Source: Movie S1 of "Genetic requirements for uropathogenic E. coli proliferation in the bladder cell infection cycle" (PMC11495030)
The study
The authors screen a transposon-insertion library of uropathogenic Escherichia coli UTI89 for genes that matter at successive stages of infection of cultured human bladder epithelial cells, including dispersal in urine and later recovery in rich medium, and test selected genes with deletion mutants.

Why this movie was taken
It follows up slmA, a gene picked from the recovery-stage screen. SlmA helps prevent cell division from occurring over the DNA. Filamentous bacteria were placed on LB agar; the text implies they came from infected bladder cells after dispersal, but the caption does not say so. Two panels: left, UTI89 lacking slmA (labelled UTI89 Delta SlmA); right, wild type (UTI89 WT). Greyscale transmitted-light images, probably bright field; no fluorescent marker is visible. Printed clock 0 to 180 min, 37 frames, so about 5 min apart if evenly spaced. Scale bar 20 µm.

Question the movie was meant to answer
What do filamentous bacteria do over time on rich medium, and does loss of slmA make any difference?

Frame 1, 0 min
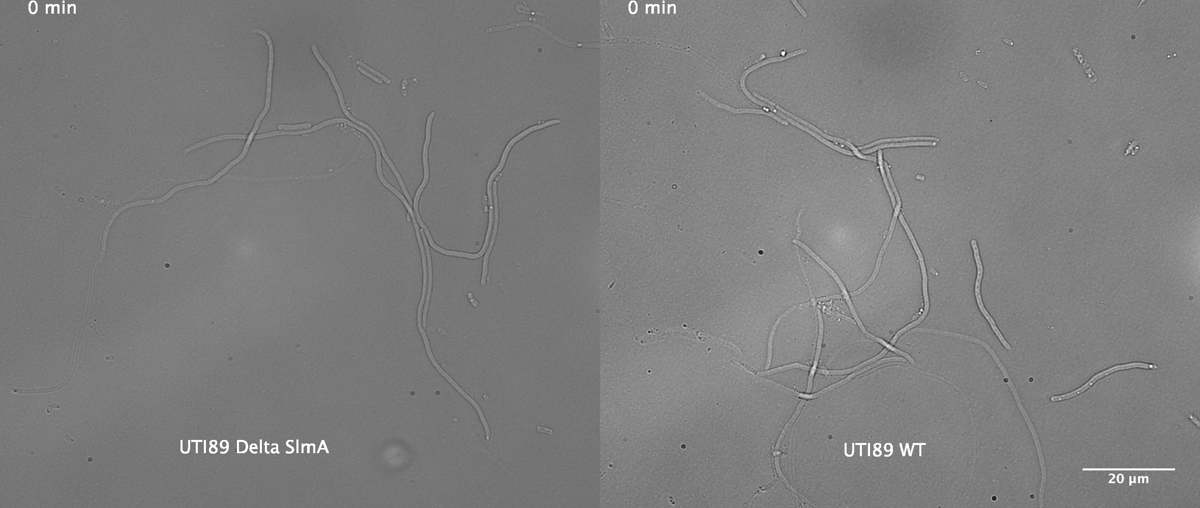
These bacteria are uropathogenic *E. coli*, most of which have kept growing in length without dividing, so each filament is one long cell, or a chain of cells whose septa cannot be resolved here. In other work, such filaments carry many chromosome copies along a shared cytoplasm. Division normally begins when FtsZ assembles into a ring at the membrane and recruits the machinery that builds the septum. The Min system keeps rings away from the poles, while SlmA, bound to specific chromosomal sites, disrupts FtsZ assembly over the DNA. In a filament, this should favour the gaps between nucleoids as division sites. UPEC filaments formed during infection can return to rods, and rich LB agar should supply the nutrients for that. The experiment asks whether they resume growth and division, and whether losing SlmA changes the timing or placement of cuts.

At 0 min both strains are largely filamentous, but lengths vary widely. The longest ΔslmA cells run to roughly 100 µm, while a few ΔslmA cells, one lying on a filament and two side by side near the top, are only about 7–9 µm, not far above an ordinary rod of a few micrometres. Wild type includes both tangled long filaments and separate ones near 25 µm. Their sides look smooth, with no clear constrictions, so division is not yet evident. Some fainter filaments may be out of focus or damaged; without a DNA label, nucleoid positions and viability remain unknown.

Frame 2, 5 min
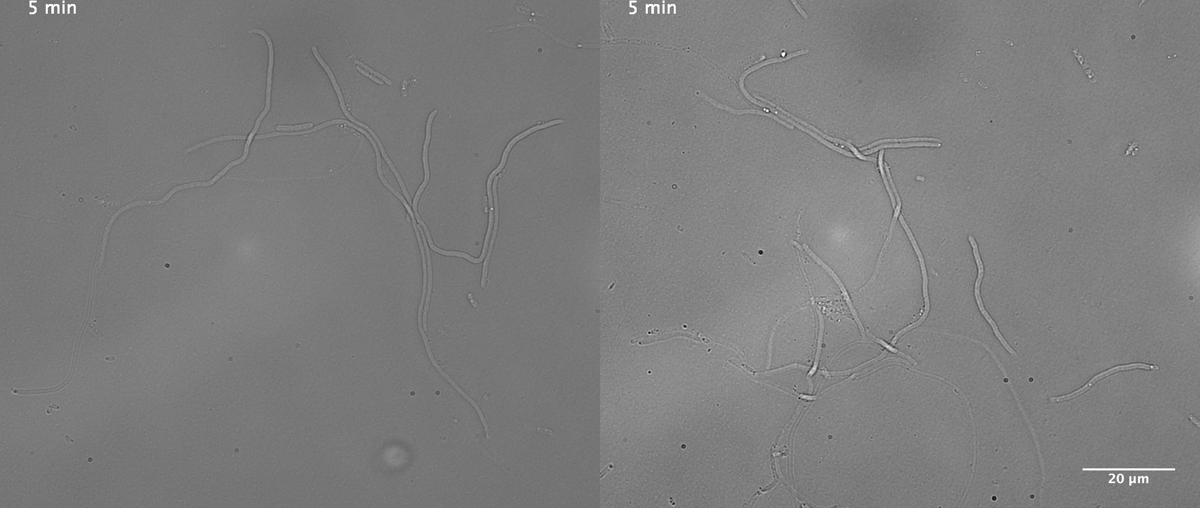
Both strains are already elongating, and the first sign of division comes in ΔslmA. The two short ΔslmA cells lying side by side each have a notch near the middle by 5 min, which was not clear at 0 min, so their septa are probably already constricting. These cells need only one cut to become rods and may have been close to dividing when they reached the agar. FtsZ can therefore build at least some septa without SlmA.

The longer cells still have smooth sides. One isolated wild-type filament goes from about 25 to 28 µm while its neighbour gains well under 1 µm, so neighbouring filaments of one strain do not start growing at the same rate. In ΔslmA, one filament's tip advances by a couple of micrometres along the fainter filament beside it. These gains run outward at cell ends, as expected if new wall is inserted along the length and pushes the poles apart, though the smallest are at the limit of measurement.

Several wild-type filaments in the tangle lose contrast while the isolated ones stay sharp. They may be losing cytoplasm through lysis, or settling to another depth. ΔslmA filaments also fade somewhat, so a focus shift must contribute, and death cannot be concluded.

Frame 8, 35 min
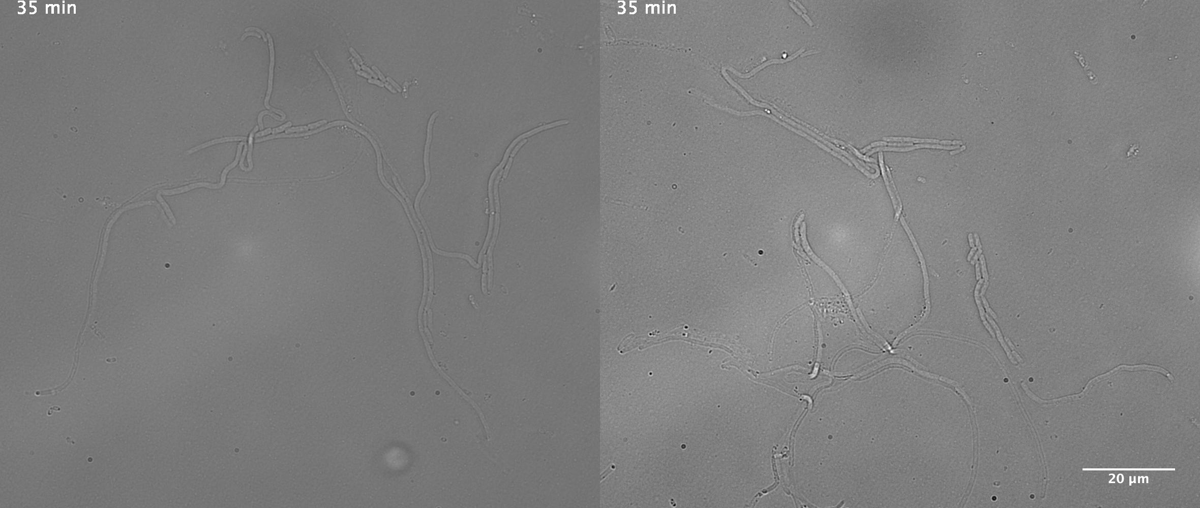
Both strains have now begun dividing while still elongating, so losing SlmA does not block the return to division. The kinked isolated wild-type filament offsets sharply at its bend by 10 min, and its pieces then slide past one another until several lie side by side at 35 min. Growth probably drives the sliding, since each new pole pushes against its neighbour. Separation this early suggests the septum was already forming, so smooth outlines do not rule out hidden septa. The other isolated filament stays uncut while growing from about 25 to 38 µm, and it lengthens faster as it goes.

ΔslmA is no later. The short cell lying on a filament shows a cut by 10 min, doubles its total length from about 7 to 14 µm by 25 min and then cuts again, while the notched pair becomes a cluster of shorter cells. Long ΔslmA filaments follow. The right-hand pair shows a cut near its lower end by about 20 min, and from about 25 min a free end juts out partway along the long left filament, most likely a division. That filament also buckles into loops, as expected when growth pushes against tangled or stuck ends. Cell length and starting state therefore seem to matter more than genotype for when the first cut appears. Without a DNA label, placement over nucleoids cannot be judged.

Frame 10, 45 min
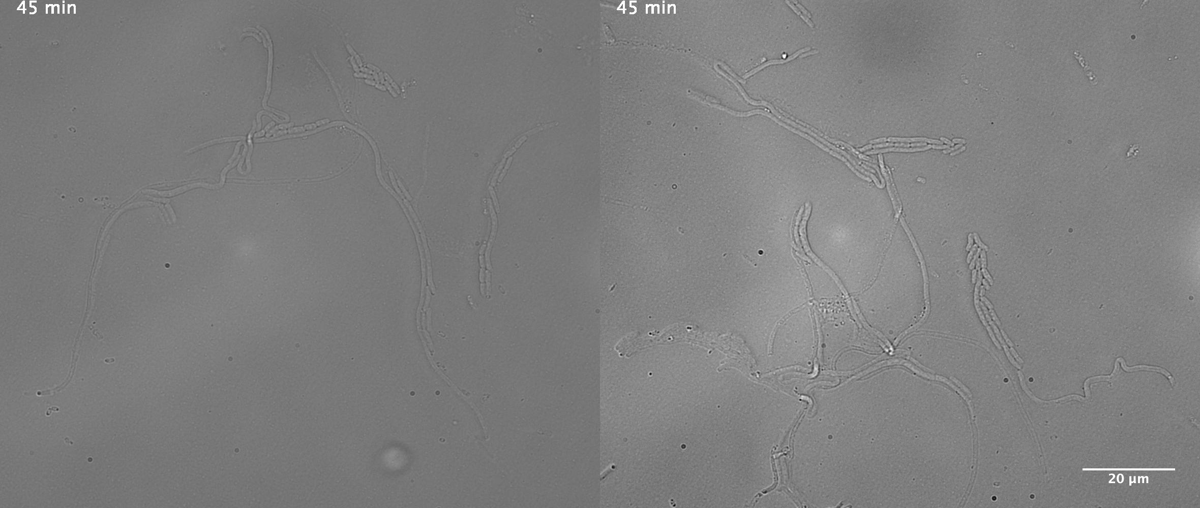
Division is spreading through both strains while the filaments keep elongating. In ΔslmA, the suspected cut in the long looped filament is now well supported: two ends separate by 40 min and then slide past each other, as expected when growth pushes newly made poles apart. Pieces also become distinct in the paired filaments beside it. In wild type, the isolated cluster packs into more short cells, and short cells separate at the end of another bundle. A thin wild-type filament with little end displacement buckles into sharp kinks, probably because growth adds length between points held by friction or adhesion.

Between 35 and 40 min, one ΔslmA filament abruptly fades along much of its length, including its bridge to the pair, while touching neighbours stay sharp. Lysis with loss of cytoplasm now seems likelier than focus drift, though unproven. Both strains can cut filaments into rods, but one death cannot be assigned to losing SlmA.

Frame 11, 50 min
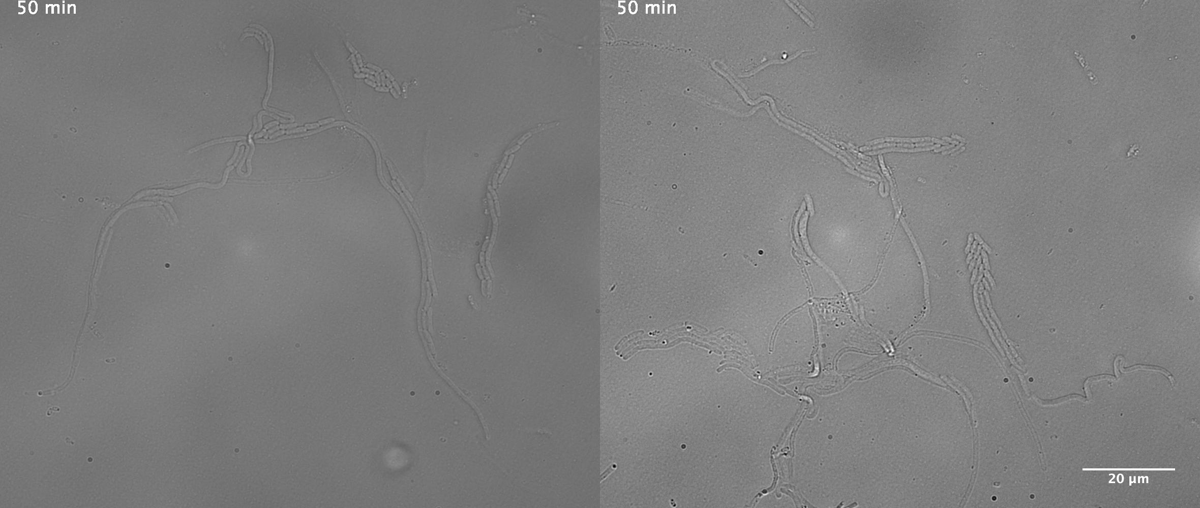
Growth is outpacing the room these filaments have to slide. In wild type, the paired filaments at the upper left bend from a gentle wave into a sharp hump while the nearby hairpin tip hardly moves. Wall added along their length is probably being compressed between points held by contact or adhesion, so they buckle sideways. The isolated wild-type cluster shows more staggered short cells. In ΔslmA, the separate right-hand chain also resolves into more short pieces as its upper end reaches further out, so division continues without SlmA, though sharper focus may exaggerate this.

One wild-type filament of the buckled pair fades from its free end to the bend. Lysis is possible, since its partner stays sharp, but the buckle may have lifted it out of focus. Elsewhere in both panels, blurred cells sharpen, including the wild-type bundle at the lower left, now visible as parallel chains. Fading alone is therefore weak evidence of death.

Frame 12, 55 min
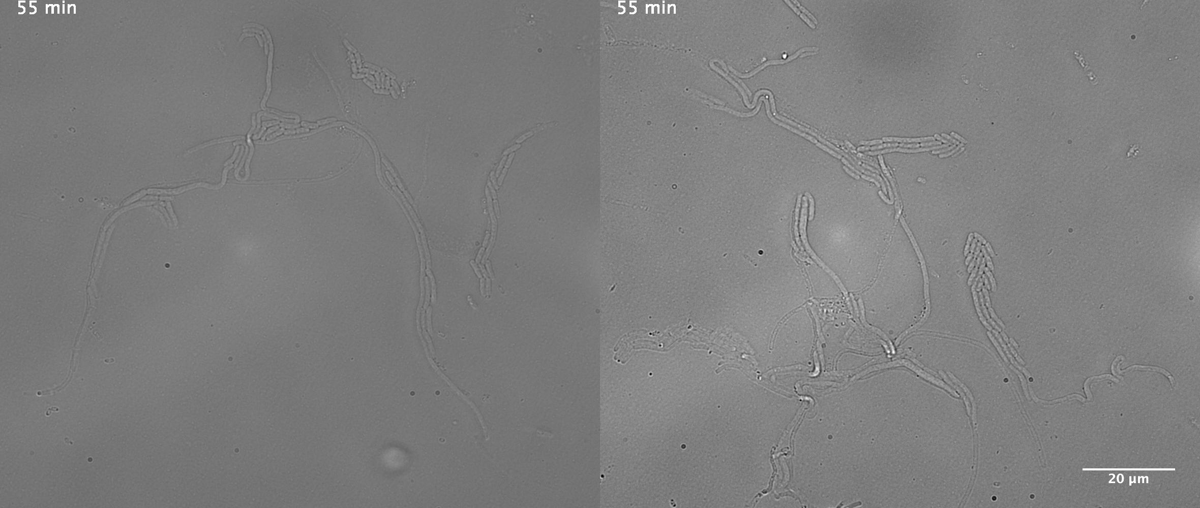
Newly divided cells are now taking up growth by folding and sliding rather than by lengthening the whole chain. In ΔslmA, the separate right-hand chain keeps nearly the same end-to-end span, while its lower pieces tilt into a zigzag and those above overlap more. Each rod probably still elongates, but its neighbours resist being pushed outward, so the weak joints between new poles give way. Many pieces are about 3–4 µm, close to ordinary rods, yet longer stretches persist, so division is uneven along the filament. Beside the long ΔslmA filament, a free end advances about 1 µm and a kink behind it suggests another cut.

Wild-type cells also stagger, and the upper-left hump tightens into a loop. Its partner, which I thought might have lysed, is sharp again, so focus better explains that fading. The lower-left bundle turns faint and granular; lysis is possible, but it has sharpened and blurred before. Neither strain shows a clear division advantage.

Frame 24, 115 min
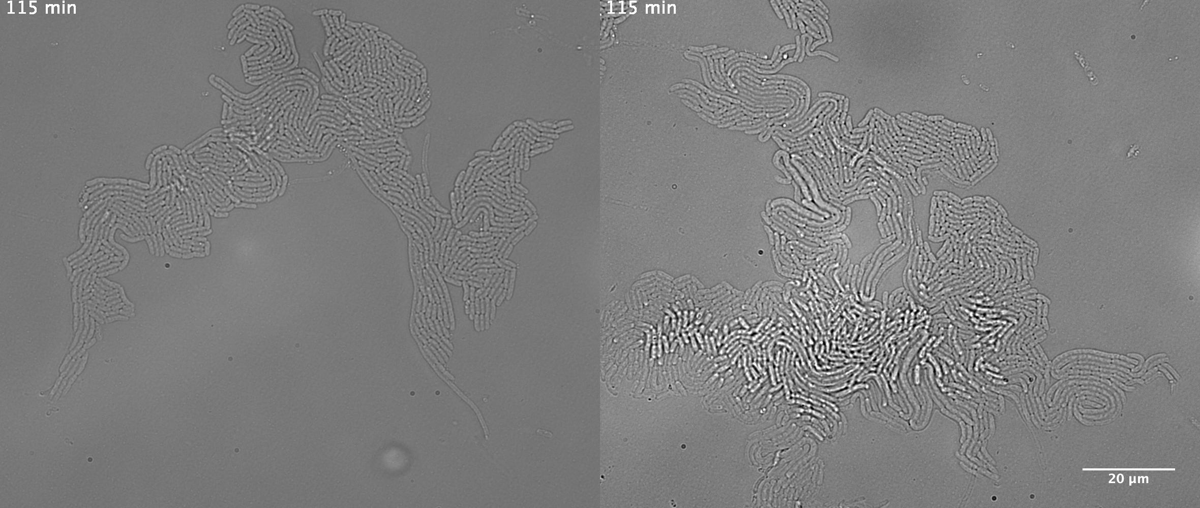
Both strains have now turned filaments into microcolonies of dividing rods. Change is modest to 65 min, but by 105 min single filaments have become broad rafts. In ΔslmA, the long left filament is replaced by rows of mostly 3–4 µm rods, so repeated septation works without SlmA. Rods growing within a confined line push sideways, and daughters slip into new rows. That explains why the raft still traces the parent filament, and why its lower tip hardly moves. Wild type does the same, and its coiled filament has become a spiral of parallel chains.

Wild type also contains an unusual lineage at its left margin. These cells swell to roughly 2 µm across, against about 1 µm for nearby rods, yet they do divide. Paired notches appear at 65 min, a septum crosses the cell by 70 min, and the two new ends slide past each other by 85 min. Another cut separates around 110–115 min. Their daughters stay long, about 10 µm or more, so septa work but are widely spaced.

Bright wild-type cells crowd the densest tangle, probably because compression tilts or stacks them into a second layer. The denser starting tangle could explain this without SlmA. Small, faint rods multiply within the lower-left wild-type bundle from about 75 min, so its granular look was not wholesale lysis. Thin filaments in each strain that faded early have not grown since, and are probably dead. Any subtle delay or misplaced cut in ΔslmA cannot be judged here.

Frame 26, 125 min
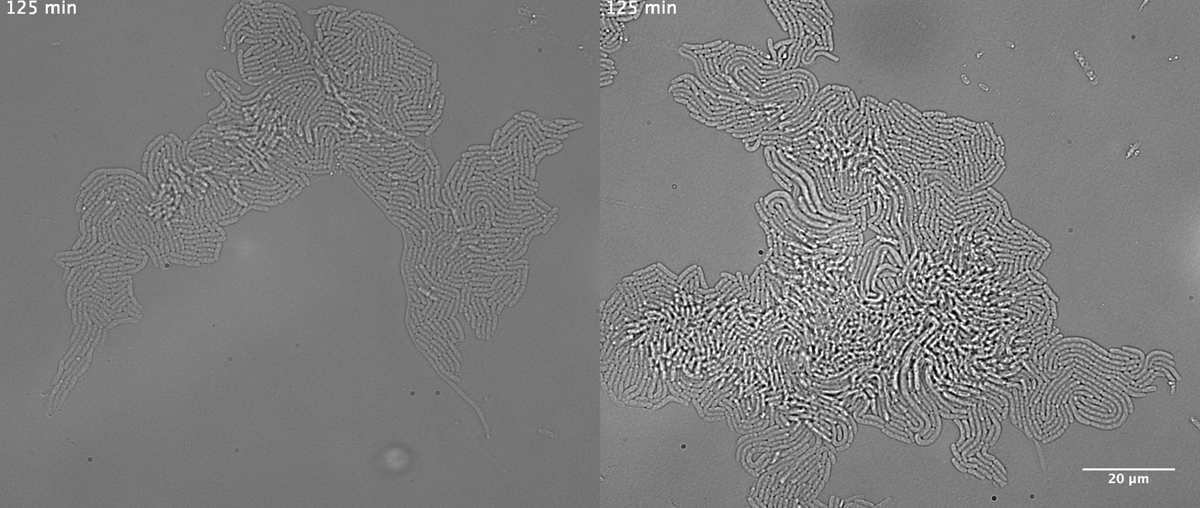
Growth is now pushing both strains from flat rafts into a second layer, because interior rods are boxed in on all sides while edge rods can still move outward. In ΔslmA, the few bright cells in the left raft at 115 min become broad patches by 125 min, and others appear along the seam where the two upper lobes press together. In other *E. coli* microcolonies under agarose, in-plane pressure starts a second layer, and where two colonies collide it begins at the collision site [PMC4208374]. The same onset here supports crowding, rather than SlmA status, as the cause; wild type probably got there earlier because its tangle began denser.

In wild type, the stacked zone spreads across most of the centre. A roughly 15 µm open space there nearly closes as a chain folds into it, and the neighbouring right-hand lobes merge. The wide, long wild-type cells at the left margin are still separating from their last cut: the two new ends overlap by about 2 µm at 115 min and more than 4 µm at 125 min, as both daughters elongate past each other. They divide into long daughters rather than failing to divide. Where cells overlap, short pieces cannot be counted as divisions.

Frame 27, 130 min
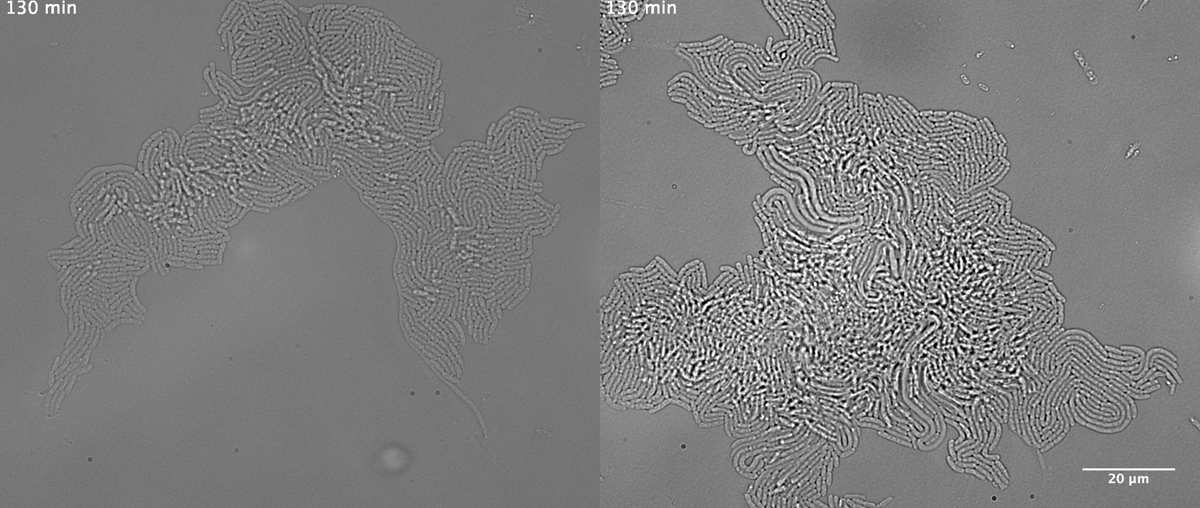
Growth is now going upward more than outward in both strains. In ΔslmA, the overlapping cells along the seam between the upper lobes spread within 5 min into a broad band that nearly joins the patches in the left raft. Fresh patches also appear inside the right-hand raft, which grew from the separate chain, while most outer edges advance only about 1 µm or less. Interior rods probably tilt or climb once their neighbours can no longer slide away, and each displaced rod may destabilise those beside it. Separate onset in different ΔslmA rafts again favours crowding over genotype.

In wild type, the last central gap closes, the chain folded beside it is squeezed narrower, and the stacked zone spreads upward. The wide, long cells at the left margin bend further while their two new ends slide another 1–2 µm past each other inside the bundle. Continued sliding shows that these daughters still elongate after their cut. They remain far longer and wider than neighbouring rods, so septa probably form less often per unit length there, despite SlmA; the reason is not visible here.

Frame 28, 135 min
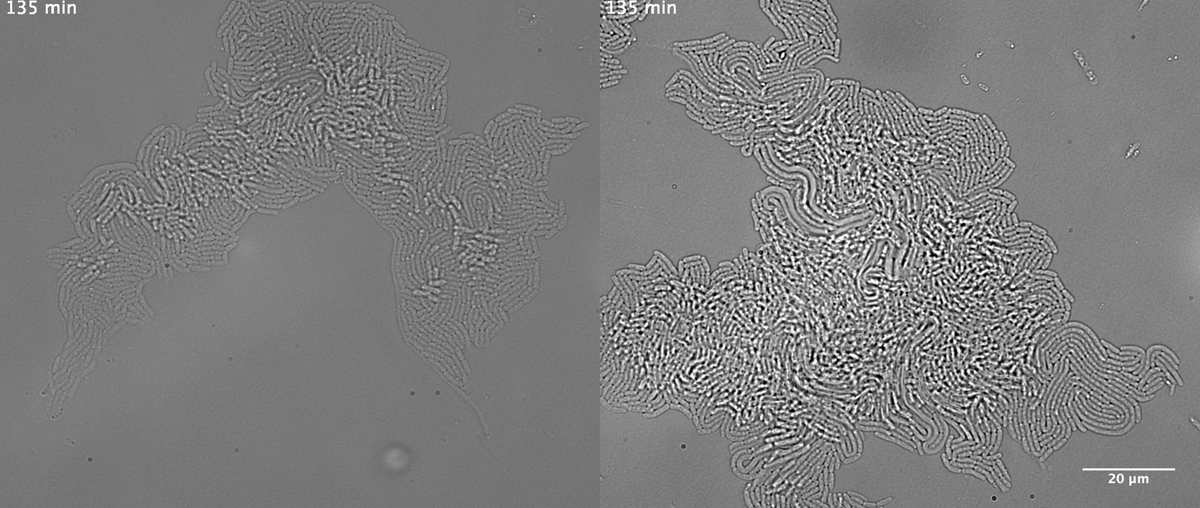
Short rods and long daughter cells are relieving the same crowding in different ways. In wild type, the wide, long cells at the left margin fold from a gentle curve into a tight S while the ends of the bundle stay almost in place, yet they remain in one layer as short rods around them stack. A short rod can tilt out of the plane once its ends are squeezed; a long cell is held along its whole length, so it probably buckles sideways instead. In other bacterial colonies, shorter cells also tilt upward more readily. No new cut is visible in these cells, though ends left by the earlier one lie within the bundle, so the fold involves a few long cells side by side rather than one undivided filament. Their own elongation and pressure from neighbours could both drive the fold.

In ΔslmA, the stacked zones of the left raft and upper lobes now join, and new patches appear in the neck to the right-hand raft and in the lower left raft. Wild-type stacking also spreads into the upper lobe. Thin outer lobes in both strains stay flat, where rods can still push outward.

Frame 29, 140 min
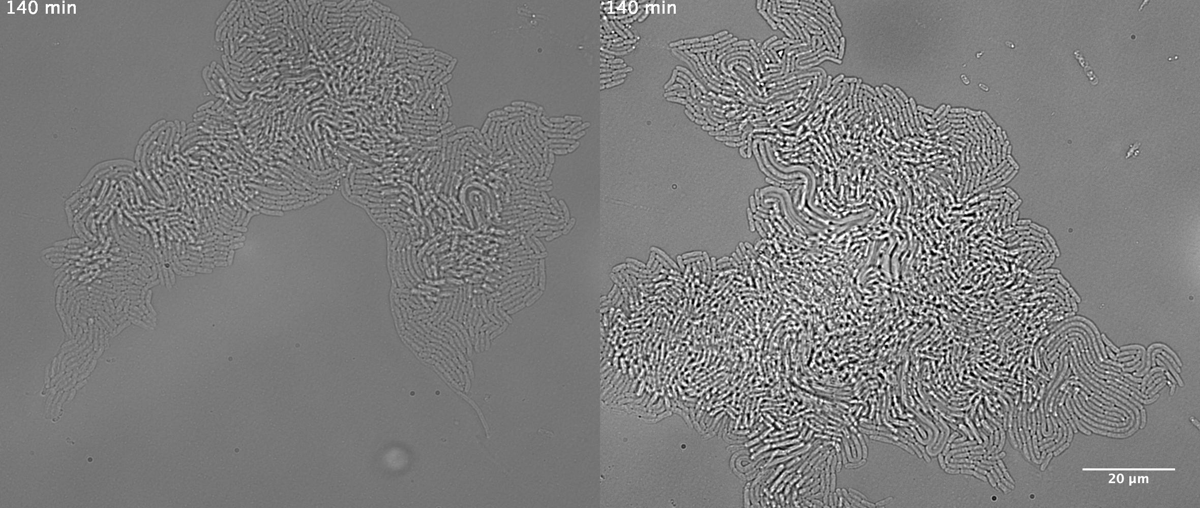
Stacking is now overtaking most of the crowded interior in both strains. In ΔslmA, separate patches in the right-hand raft merge within 5 min into one broad zone, the patch in the lower left raft enlarges, and the upper lobe's stacked area nears its edges. The outlines advance much less, so this spread probably reflects rods growing throughout the interior and tilting or climbing as they lose sideways room. The thin tails stay flat.

A hairpin about 9 µm tall also stands out at the centre of the right-hand ΔslmA raft, where nested rows curved before. It may be a folded chain pushed upward or an undivided cell; septa cannot be resolved.

In wild type, the lower lobe stacks too. The smooth, long cells at the left margin keep their S shape, but short rods crowd between and apparently over their arms, and the central smooth bundle is partly obscured. Their disappearance from view would therefore not show division.

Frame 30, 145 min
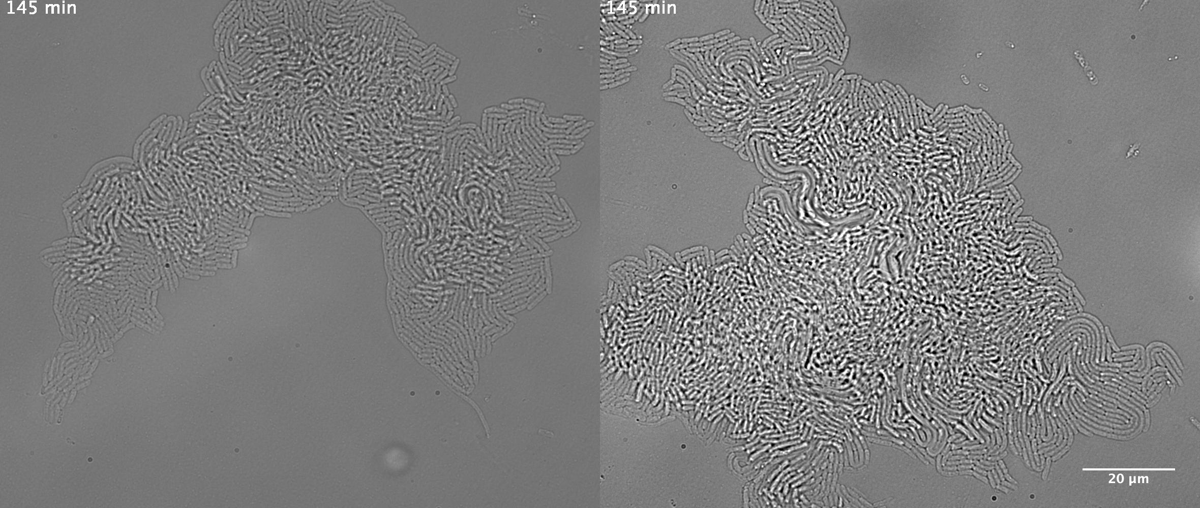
Growth is still converting crowding into overlap in both strains, and the wild-type interior now bends its remaining long cells more sharply. The smooth bundle at the wild-type centre, gently curved at 140 min, folds into a tight chevron and its visible span shortens slightly, while short rods pack around it. Rods elongating around it probably compress it end to end, and its own growth may add load. This fits the idea that long cells buckle where short rods tilt, though overlapping rods hide part of it and no cut is clear. The S-shaped cells at the margin keep their fold as stacked rods press closer around their lower arms.

In ΔslmA, the lower-left patch joins the main stacked zone. The hairpin in the right-hand raft retains only a small arch, with short rods where its arms stood out. A chain breaking up would explain this, but so would burial, so it is not evidence of division. Outer edges move little in either strain.

